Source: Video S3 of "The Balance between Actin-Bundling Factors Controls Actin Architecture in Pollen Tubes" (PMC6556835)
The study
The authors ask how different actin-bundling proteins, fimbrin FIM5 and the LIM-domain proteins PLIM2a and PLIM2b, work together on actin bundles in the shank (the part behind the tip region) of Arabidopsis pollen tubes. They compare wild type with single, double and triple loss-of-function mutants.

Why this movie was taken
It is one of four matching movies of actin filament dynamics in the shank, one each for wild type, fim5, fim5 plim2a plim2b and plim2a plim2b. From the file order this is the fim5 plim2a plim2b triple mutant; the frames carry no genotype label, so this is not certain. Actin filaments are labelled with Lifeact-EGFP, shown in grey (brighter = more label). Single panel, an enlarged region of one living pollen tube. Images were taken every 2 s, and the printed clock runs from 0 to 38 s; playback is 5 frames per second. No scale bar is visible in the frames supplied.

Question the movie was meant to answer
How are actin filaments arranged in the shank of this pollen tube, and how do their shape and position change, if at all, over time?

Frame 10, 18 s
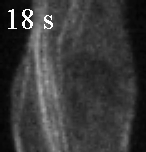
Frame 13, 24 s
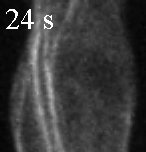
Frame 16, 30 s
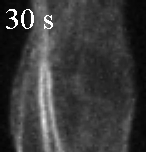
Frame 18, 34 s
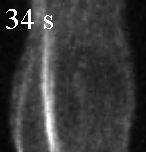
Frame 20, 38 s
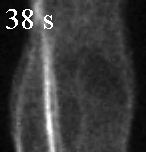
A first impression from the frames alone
Paired bundles meet and part with unequal shares of label, as if filaments passed from one to the other. The frames show two bundles of similar strength at 22-26 s that close on each other by 32-34 s. By 36-38 s a narrow gap reopens and leaves one bright cable beside a dimmer partner. Before contact the two were nearly equal, so simple touching and release would have returned them as they were. Filament exchange on contact is an inference; it would mean the bundles are remodelled by collision within about 10 s. Tilt of the dim partner out of the section, overlap blur and display saturation in the brightest stretch could mimic it.

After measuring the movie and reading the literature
Two actin bundles draw together and become unequal
In one pollen tube, two equally bright actin bundles draw together and end as one bright cable beside a dimmer strand; one wild-type pair does the same, so it looks like ordinary bundle rearrangement, and whether filaments pass from one bundle to the other was not shown.

Two lengthwise actin bundles in the shank of this one pollen tube start about equal, draw together between 26 and 34 s, and end unequal. While apart, the left bundle holds 0.47-0.61 of the pair's label; at 36-38 s it holds 0.74-0.76, or 0.71-0.73 at 38 s with fixed widths. When earlier profiles are pushed together digitally the share stays at 0.48-0.57 (also), so optical overlap does not make the difference. This is seen, in 1 pair of 1 tube.

The reported parting is weak. There is no dip at 34 s, and later only a plateau and then a shoulder on the cable's flank; the spacing recovers by 1.4 px. Clipping affects the brightest lower part from 32 s on.

One of three other movies, wild type, has a comparable pair. It also closes and ends unequal, 0.51 to 0.73, with a dip kept throughout. Its shares at 32-36 s lie near the upper edge of the overlap control, so the last frame and the fixed-width fits carry that case. The fim5 and plim2a plim2b movies had no such pair. So 2 pairs behave alike, and nothing ties the behaviour to the triple mutant.

The cause is untested. If strands passed directly between the bundles, each stretch of the left cable should gain what its neighbour loses. Simulated transfer in the same profiles gives correlations of -0.67 to -0.98 at the final spacing or closer. The movie gives +0.07 to +0.51, and +0.36 to +0.45 in unclipped rows. This speaks against exchange here, and also against the simplest form of partial zipping. In wild type the coupling is negative for two fit widths and absent for the third, so it is undecided. Gain and loss are balanced only roughly, and the pair's label rose earlier in the movie.

I therefore favour ordinary rearrangement of multi-stranded bundles, three or four strands gathering into two, with label also entering from other strands, and movement through the single focal plane as a close rival.

The source paper prints this series with both bundles traced (Fig. 3A[f]), reports bundling and debundling and counts bundling (Fig. S7D). Zipping and splitting of shank bundles are known (PMC4287052). What remains is a measured shift of label share in two pairs: a small addition, of low interest.

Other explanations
(1) Independent out-of-plane movement, the right bundle tilting out while the left comes into focus or is thickened. For: single plane, no negative row coupling, changing sum in frames 11-16. Against: nearly balanced gain and loss in unclipped rows, steady background. About 0.35.
(2) Transfer of filaments directly between the two bundles, including the first reader's exchange on collision. For: share shift beyond overlap; in WT the row coupling is negative with widths 2.0 and 2.4 px (-0.58 to -0.84), as transfer predicts, but it vanishes at 2.8 px (0.00, -0.01), and at close spacing fit crosstalk alone can give negative values (-0.61 to -0.93 at 5.8 px). Against: positive coupling in this movie; no clear parting. About 0.1.
(3) Overlap, fit error or clipping alone. Against: superposition controls in this movie. In WT the free-fit shares of 0.67-0.69 in frames 17-19 lie near the top of the single-row control range (5-95% up to 0.65-0.68, maximum 0.74-0.75), so only frame 20 (0.73) and the fixed-width medians (0.60, 0.64, 0.73 against 0.44-0.54) stand clear. About 0.05.
Bundles twisting round each other cannot be excluded; it is counted under (1).

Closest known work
PMC4287052 (nearest; passages opened): shank filaments brought together by 'zipping' into a larger bundle, and debundling of one bundle into two, with frequencies. Same process and place. Left as new: only a measured shift of label share within a closing pair, 2 pairs.
PMC6556835 (source; opened): same bundles shown and traced; bundling reported and counted; label share not measured in what I read.
PMC3426786 (passages opened): plant bundles form by 'catch and zipper'; bundling, unbundling and myosin-dependent sliding reorganise cortical actin. Same mechanism, other cell type.
PMC13280191 (passage opened): bundles of 13 +/- 5 filaments, catch and zipper; modelling paper.
PMC6600335 (passages opened): bundling frequency in guard cells.
PMC6321563 (passages opened): thick shank bundles stable, thin ones undulating.

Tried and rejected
First script failed on an import. Small-window free fits hit bounds and were replaced. Ghost image: no autocorrelation peak. Overlap alone: rejected for this movie, less clearly for WT frames 17-19. Clean reopening of the gap: not supported. Local transfer: rows go the wrong way in this movie although the simulated positive control is detected. Constant total label: holds only roughly and depends on rows and fit width, net -2 to +26%. Searches for exchange between bundles gave no direct match, which is weak evidence since only openly licensed titles and abstracts were searched.

